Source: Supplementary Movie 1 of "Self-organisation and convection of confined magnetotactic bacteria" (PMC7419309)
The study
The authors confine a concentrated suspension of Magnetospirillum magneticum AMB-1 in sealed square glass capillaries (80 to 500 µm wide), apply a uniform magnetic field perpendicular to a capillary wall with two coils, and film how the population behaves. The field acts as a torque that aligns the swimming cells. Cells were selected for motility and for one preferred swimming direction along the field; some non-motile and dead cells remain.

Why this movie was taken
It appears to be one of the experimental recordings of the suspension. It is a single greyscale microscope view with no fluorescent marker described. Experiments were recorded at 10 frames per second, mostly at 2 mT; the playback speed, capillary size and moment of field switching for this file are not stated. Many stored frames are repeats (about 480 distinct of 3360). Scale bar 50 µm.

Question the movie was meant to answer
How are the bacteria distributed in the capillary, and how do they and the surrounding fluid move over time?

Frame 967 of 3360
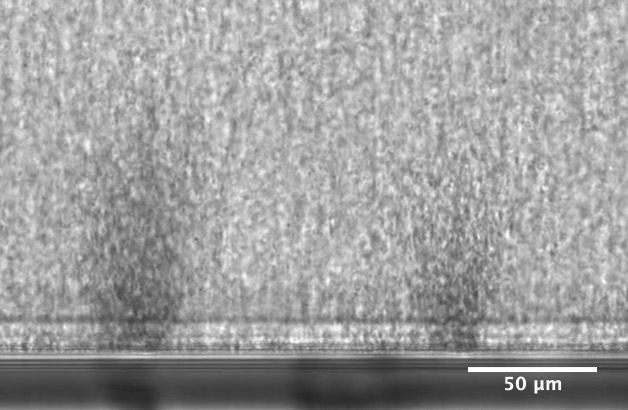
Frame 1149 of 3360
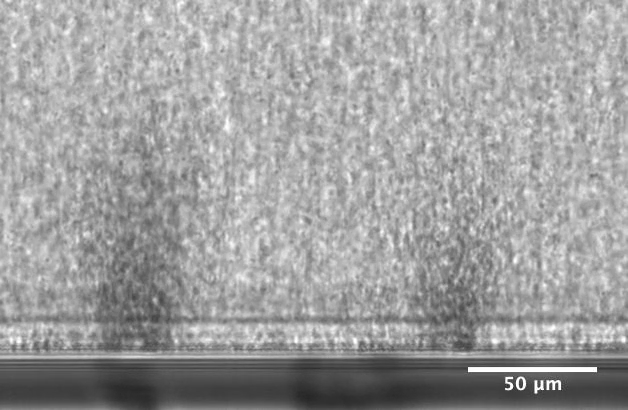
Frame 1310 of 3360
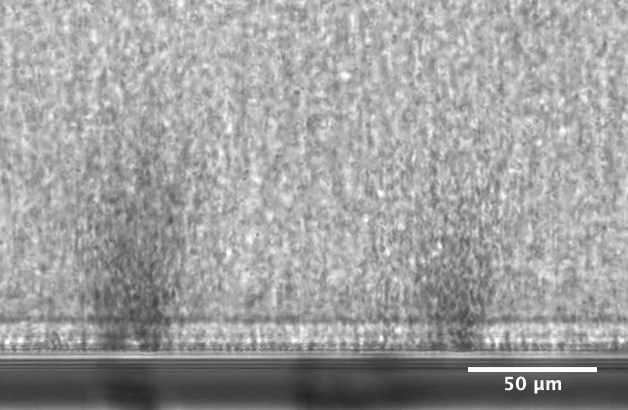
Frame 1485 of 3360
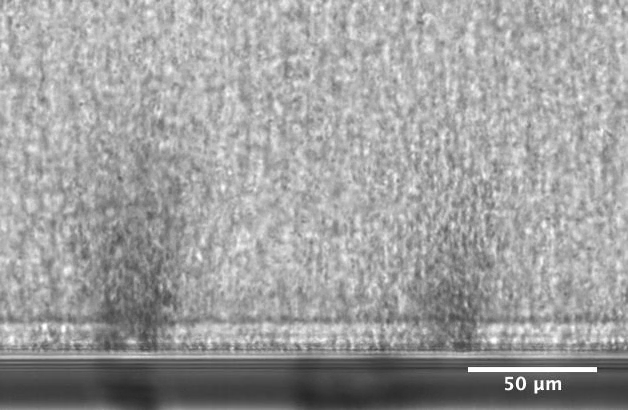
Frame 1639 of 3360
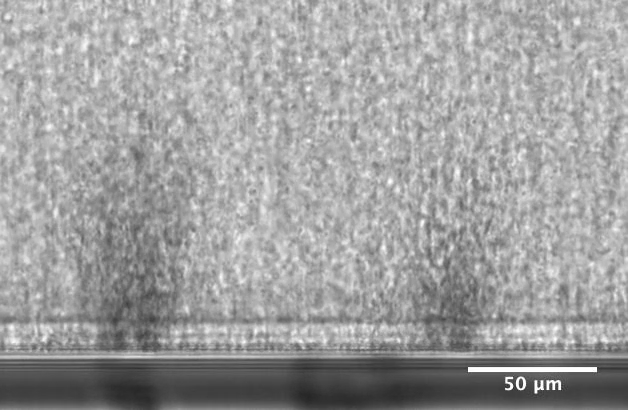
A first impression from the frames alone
Both feet add a new strand on the leading side of their shared slide, so plumes may migrate by treadmilling. Seen: both feet slide about 6 to 8 µm in the same direction relative to fixed marks in the glass band. The smaller foot gains its second strand on the side facing the larger plume, and the larger foot's second strand lies on the side away from its neighbour. Both are the leading side. Inference: a plume may move by recruiting wall-held cells at one edge and losing them at the other, rather than being carried whole. The notes treated the sliding and the strand formation as separate events. Only two plumes are seen, so the agreement could be chance.

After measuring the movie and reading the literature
Drifting bacterial plume feet carry their strands along
The feet of two plumes of magnet-guided bacteria drift the same way along the glass, and three of their four dark strands clearly move too, so the feet do not advance by adding fixed strands in front; whether single cells are swapped was not tested.

First, the limits. No individual cell was tracked, so whether plume feet exchange cells as they drift was not tested. One of the four strands shows almost no net movement, and flexible three-component fits do not separate drift from fixed positions.

The first reader proposed that two plumes creep along the glass by adding a strand in front and losing material behind. The slide itself is real: both feet move left, by 4.8 and 5.9 µm, while marks in the glass move 0.4 µm. Both end with an extra strand on the leading side. But in the smaller foot that strand is already a shoulder at the start and only darkens, and in the larger foot a light gap opens within a band that was already dark.

If strands stayed put while their brightness changed, their positions would be constant. Three of four moved, by 13 to 20 px; the fourth, on the right of the larger foot, is near the same place at both ends. Both feet match their later profiles better after a leftward shift, 0.97 against 0.76 for the smaller. With brightness free in both models, two drifting strands fit better than two fixed ones in both feet. Synthetic fixed strands put through the same fit returned almost no drift. Against this, over the whole film the smaller foot fits fixed strands of free brightness better than drifting strands of constant brightness. Drift and brightening both occur.

The other two recordings give no leading-side rule: 12 strand births leading, 14 trailing and 7 beside a still host, with opposite biases on different walls. The most similar plume carries its second strand behind.

The simpler picture is a density peak on converging wall flow, drifting with its visible strands. Speckle flows towards both feet up to 7 to 20 times faster than they move, as Fig. 3 of the paper shows. Continuous passage of cells through the feet is inferred. The cause of the shared drift is open: bulk flow has a similar size and sign for most of the film but fades before the drift ends, and attraction to a plume out of view is possible.

The paper reports attraction and merging and plots drifting feet. It calls this movie steady. No figure shows strands inside a foot. What is left as new is small: one foot here, and one plume in another movie, look double while drifting, which could be overlap in depth.

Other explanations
1a. Treadmilling by discrete strands that stay put: about 5%. For: leading strands gain relative brightness in both feet; three-component fixed fits. Against: 3 of 4 strands move; births 12 leading, 14 trailing.
1b. Exchange of individual cells, biased to the front: about 15%, untested. Against: in the smaller foot wall inflow is faster from the trailing side (0.41-0.47) than the leading side (0.16-0.33), though density was not measured.

2. Slow bulk drift of the suspension as cause of the shared direction: about 35%. For: plume spacing is nearly constant (316.5 to 313.7 px), and mean flow higher up is about -0.02 to -0.04 px per kept frame, similar to the feet; an injected -0.03 was recovered. Against: that flow falls near zero in the last two of seven segments while the feet still drift. Two plumes need not average to zero.

3. Attraction to an unseen plume or cluster as the cause: about 35%. For: it is the paper's mechanism, and branch endings beside drifting hosts were 24 leading, 16 trailing in the other movies. Against: none is seen arriving here.

4. Strands at different depths seen in projection: about 30% for the double look; not testable in one focal plane.

5. Stage drift: excluded as the main cause (1 px of 12-15 px).

Rivals 2-4 can act together, so percentages overlap.

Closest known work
Nearest: PMC7419309 (source, opened). Same: plumes fed by converging wall flow, drifting, attracting and merging. Differs: no mention found of double strands in a foot, or of drift in the nominally steady movie. That is all that is left as new.

PMC12806025 (B. subtilis plume lattice; passages opened). Same: bacterial plumes migrate, merge and are born. Differs: bioconvection driven by gravity and taxis; no foot substructure in the passages read.

PMC5121419 (magnetic microswimmer clusters; passages opened). Same: pusher chains split. Differs: simulated small dipole clusters, no wall plumes.

PMC10300678 (squirmers near walls; listing only, not opened).

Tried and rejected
Stage drift as the cause. Discrete fixed strands. A leading-side rule: births 12 leading, 14 trailing, with unstable sign: MOESM2 1 to 7, MOESM3 top 4 to 6, MOESM3 bottom 7 to 1. Counts come from an automatic ridge tracker with a 30 px neighbour rule that breaks some tracks, so they are approximate and not independent. Three-component fits were not decisive, because near-coincident components can imitate a shift. Absolute speeds were not used because playback rate is uncertain. The working file holds every sixth stored frame.

